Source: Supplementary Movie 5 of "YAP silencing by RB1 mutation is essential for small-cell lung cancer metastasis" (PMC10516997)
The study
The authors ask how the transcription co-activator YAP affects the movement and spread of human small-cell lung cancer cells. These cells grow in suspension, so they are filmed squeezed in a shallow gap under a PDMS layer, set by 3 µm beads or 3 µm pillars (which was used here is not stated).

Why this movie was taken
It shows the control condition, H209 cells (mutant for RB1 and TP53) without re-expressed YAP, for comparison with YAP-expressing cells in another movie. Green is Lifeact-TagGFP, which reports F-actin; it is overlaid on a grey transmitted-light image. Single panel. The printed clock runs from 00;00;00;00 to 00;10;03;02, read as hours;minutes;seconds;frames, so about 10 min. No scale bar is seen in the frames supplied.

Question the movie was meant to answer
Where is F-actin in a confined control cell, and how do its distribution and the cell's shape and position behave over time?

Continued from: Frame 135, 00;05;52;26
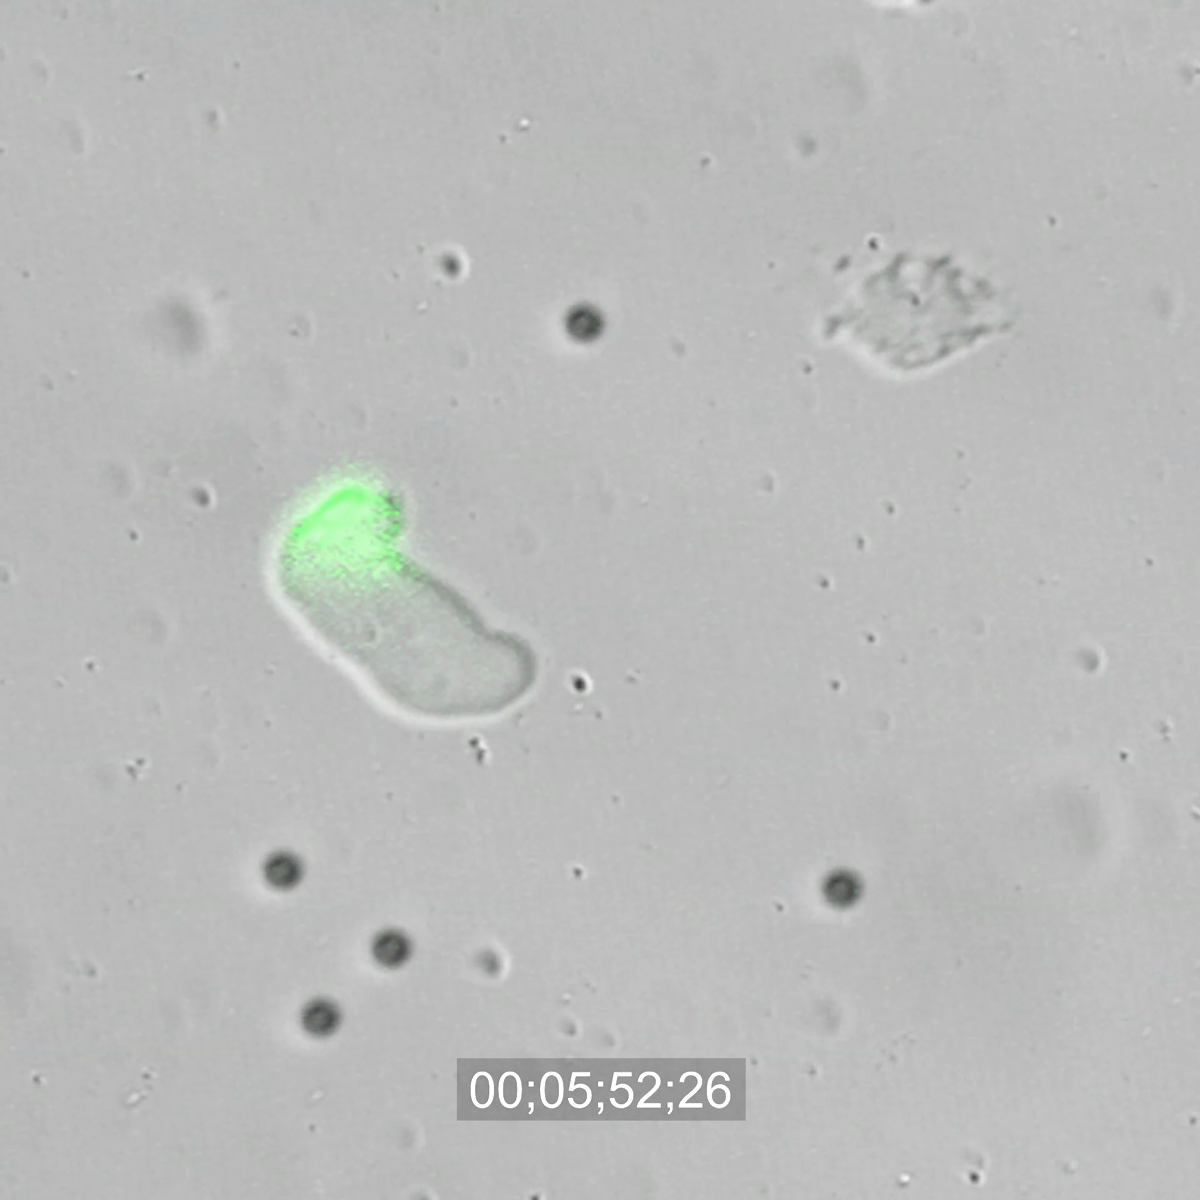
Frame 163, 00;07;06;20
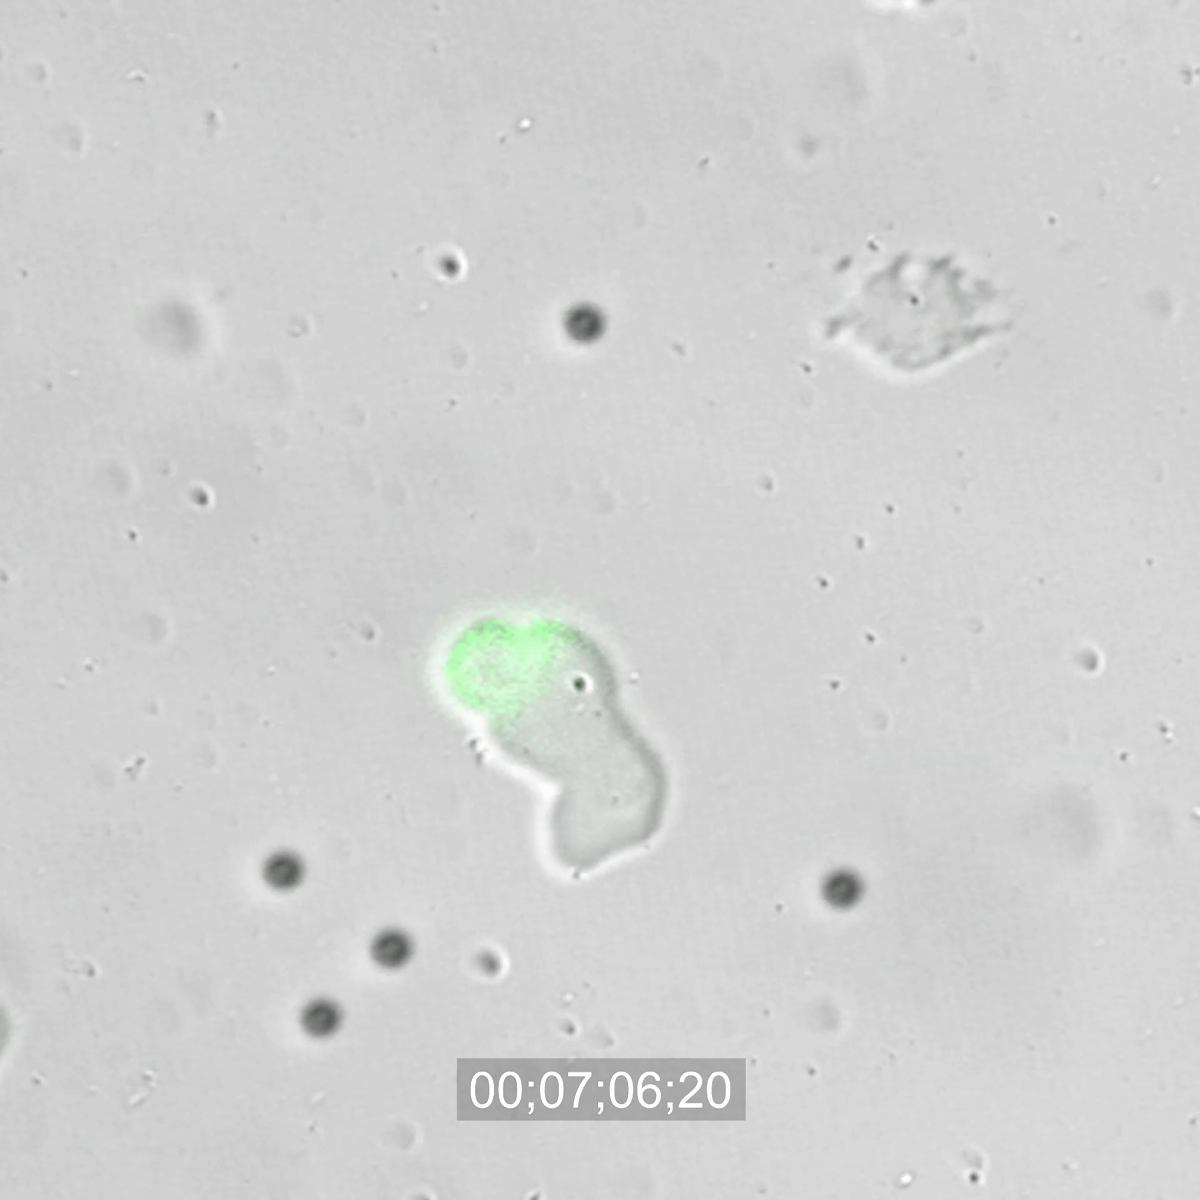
The control cell keeps advancing by replacing one front bleb with the next, and parts of its old front become its new rear. The inner bulge seen earlier grows into a knob by 6 min 6 s, but that turn is abandoned. A bud opens on the other side of the tip, overruns a small stationary particle by 6 min 16 s and widens; then a narrow-necked finger emerges from its corner, gains about 5 µm in some 10 s (if the beads are 3 µm) and broadens to redirect the cell. Lifeact remains sparse in each bud, which again fits pressure-driven blebbing.

The abandoned knob stays nearly fixed relative to the beads while the cell moves past it, ending as a rear shoulder that Lifeact enters from about 6 min 48 s. Relative to the cell, the surface is therefore moving rearward, as expected if flowing cortex grips the walls, though actin flow itself is unresolved. The F-actin pole advances about 16 µm, broadens into that shoulder and becomes dimmer in its centre than at its rim, suggesting cortical actin. Its overall fading follows the brightening transmitted-light background, which leaves saturated Lifeact less display range, so it need not mean actin loss.

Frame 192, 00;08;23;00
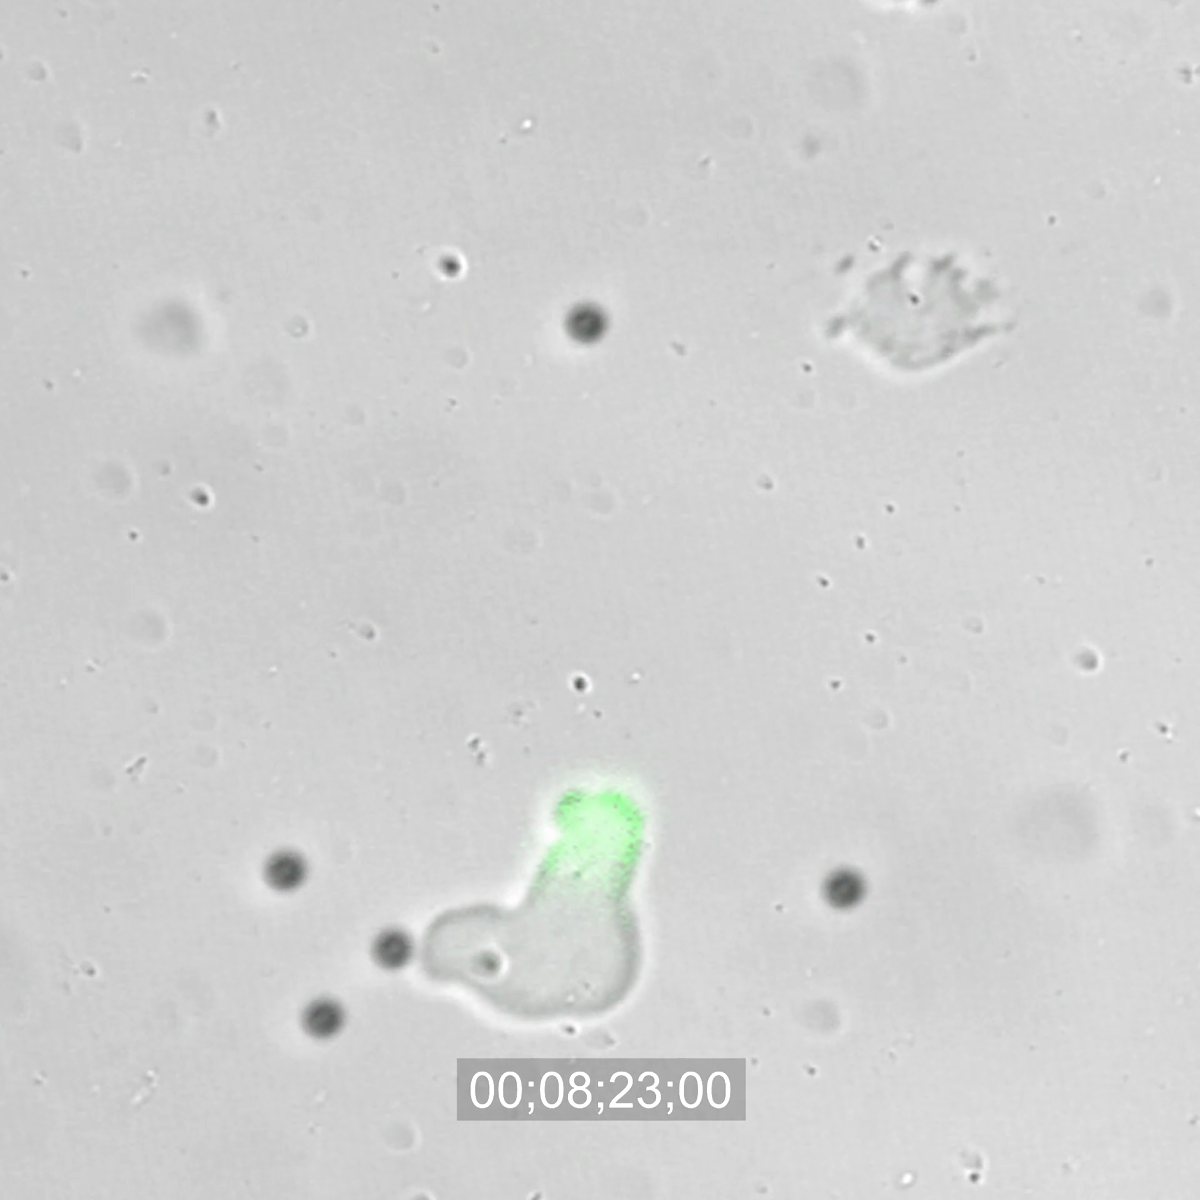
The control cell first runs straight, then stalls and makes another near right-angle turn by a new flank bleb, while its F-actin pole keeps closing in behind. The finger-like front widens and advances about 11 µm by 7 min 43 s (if the beads are 3 µm). The tip then slows, stops by about 7 min 56 s with no bead ahead, and broadens. A rounded, Lifeact-poor bud opens on one side and gains about 6 µm in 26 s, overrunning a stationary particle until it abuts a bead. Contact follows the turn, so the bead did not cause it.

The outer shoulder, previously front, creeps forward only about 4 µm while the rear edge advances about 14 µm; Lifeact fills it by 7 min 56 s. This again supports cortex gripping the walls as the body passes. The particle overrun earlier leaves at the rear by about 7 min 40 s, unmoved, so the cell body slid across it. As it leaves, the cap narrows beside it and pinches off a dimmer rear knob, still attached, probably through uneven contraction that drives cytoplasm into the front.

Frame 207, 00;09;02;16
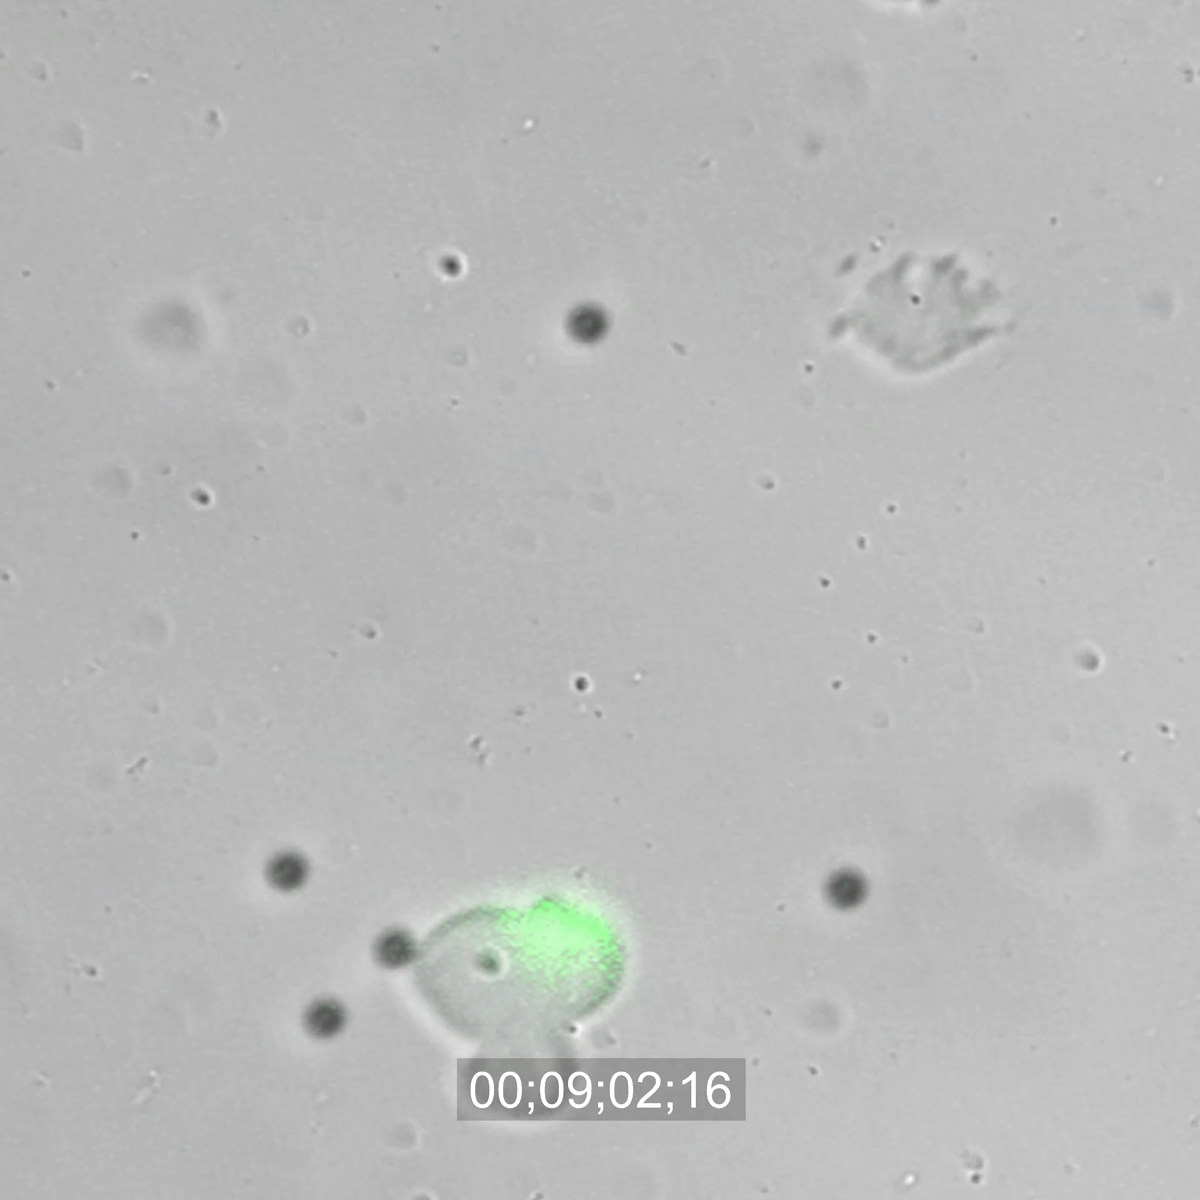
The control cell abandons its turn at the bead and resumes roughly its former heading, again by moving the bleb site while the F-actin pole contracts behind. By 8 min 31 s the bud's bead-side tip stalls and a bulge forms just beside it. The bulge then travels about 10 µm along the leading margin in some 16 s (if the beads are 3 µm), and the edge it leaves stays inflated. This again resembles circus blebbing, with membrane peeling ahead and cortex probably restabilizing behind. By 9 min 2 s a narrow-necked, Lifeact-poor bud, partly hidden by the clock, extends about 6 µm. Redirection follows contact here, so the pinned bead probably helped, although earlier turns needed no obstacle.

The rear advances about 8 µm and draws in its notched knob, rounding the main body and probably driving cytoplasm into the new bud. Lifeact spreads along the outer shoulder, extending the actin-rich pole opposite the blocked front, consistent with cortical flow or local assembly.

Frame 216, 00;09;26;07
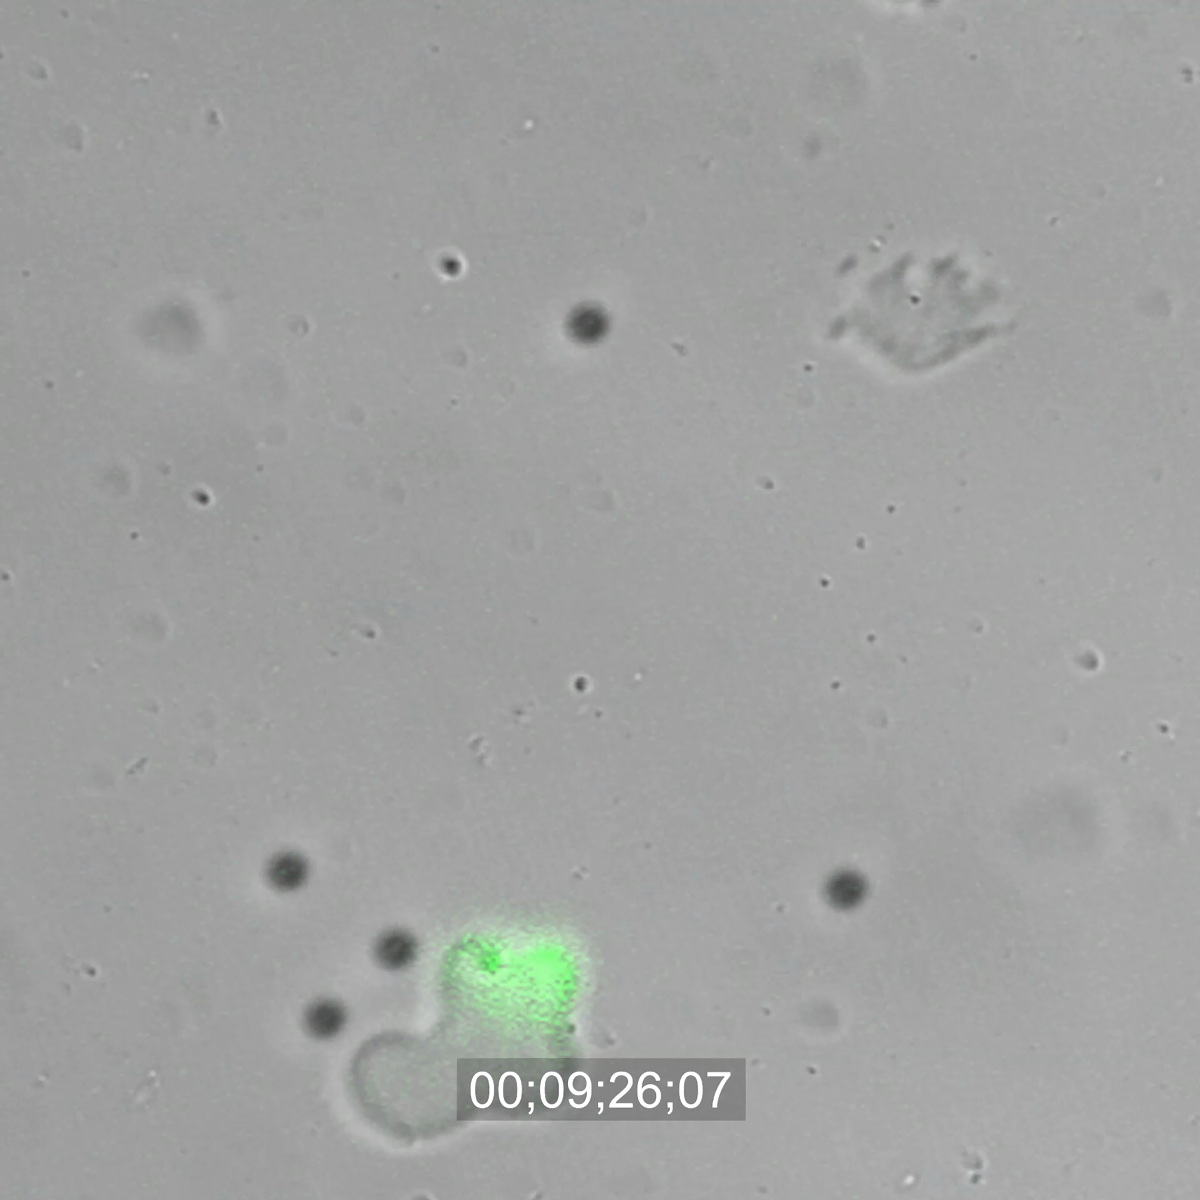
The control cell gets past the bead by emptying its blocked front into the new bud, and the blocked front then becomes part of the actin-rich rear. The bud widens toward the bead side, its edge there advancing about 10 µm in 24 s (if the beads are 3 µm) and slowing somewhat. It swells into a smooth, Lifeact-poor lobe that rounds the bead cluster, though the clock hides part of it. The trailing body narrows from about 16 to 11 µm, and its old tip pulls off the bead by about 9 min 13 s. Contraction there probably drives cytoplasm through the waist into the lobe.

Lifeact rises steadily in the abandoned tip and spans the whole trailing body by 9 min 26 s; the darkening transmitted-light background exaggerates this, but the actin-rich border does advance into the tip relative to the beads. The particle overrun earlier has not moved and now lies within this actin-rich zone, probably trapped against a wall. Rearward cortical flow would explain the spread, but local assembly remains possible. A bright Lifeact patch beside the particle could be actin gathering there or an optical effect.

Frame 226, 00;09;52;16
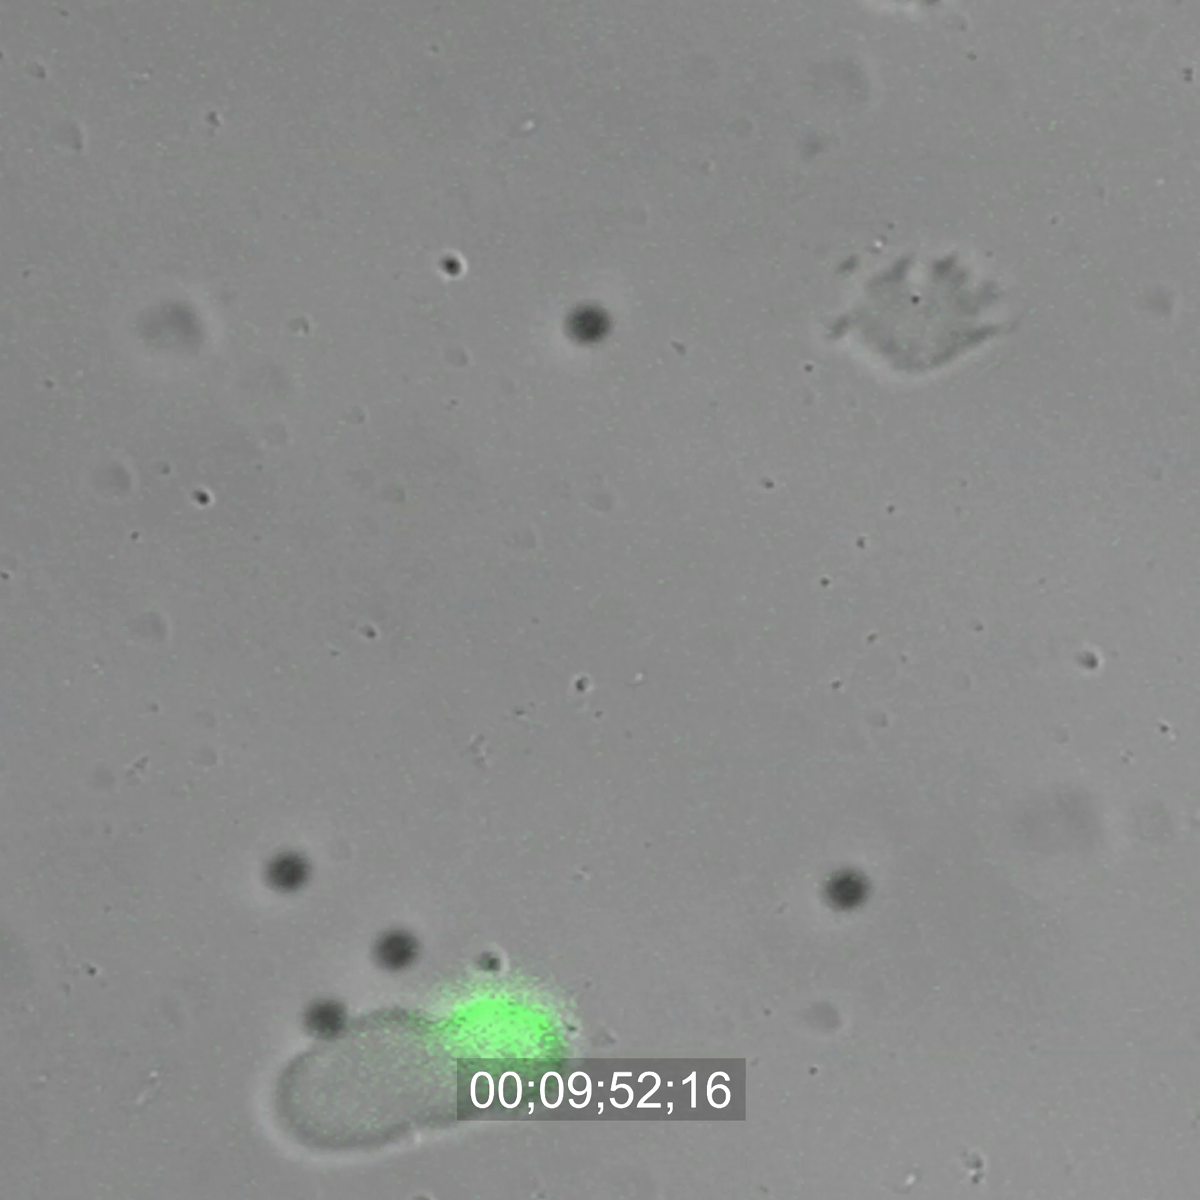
The control cell completes its way past the beads by emptying the old trailing body into the new front, which becomes the main cell body with the F-actin pole at its back. The smooth, Lifeact-poor lobe advances about 5 µm in 26 s (if the beads are 3 µm), widens until it abuts the nearest bead, and loses the deep notch that set it off. The rear barely moves until about 9 min 34 s, then its edge draws in by about 4 µm. Contraction there probably helps sustain the lobe, although the lobe was already growing before this retraction.

Lifeact condenses from a broad, patchy zone into a compact cap, as expected of cortical contraction and flow, though the clock hides part of it. The overrun particle emerges behind the cell from about 9 min 44 s, unmoved and without retained Lifeact. That supports its being outside the cell and stuck to a wall; the bright patch beside it left no lasting actin structure there.

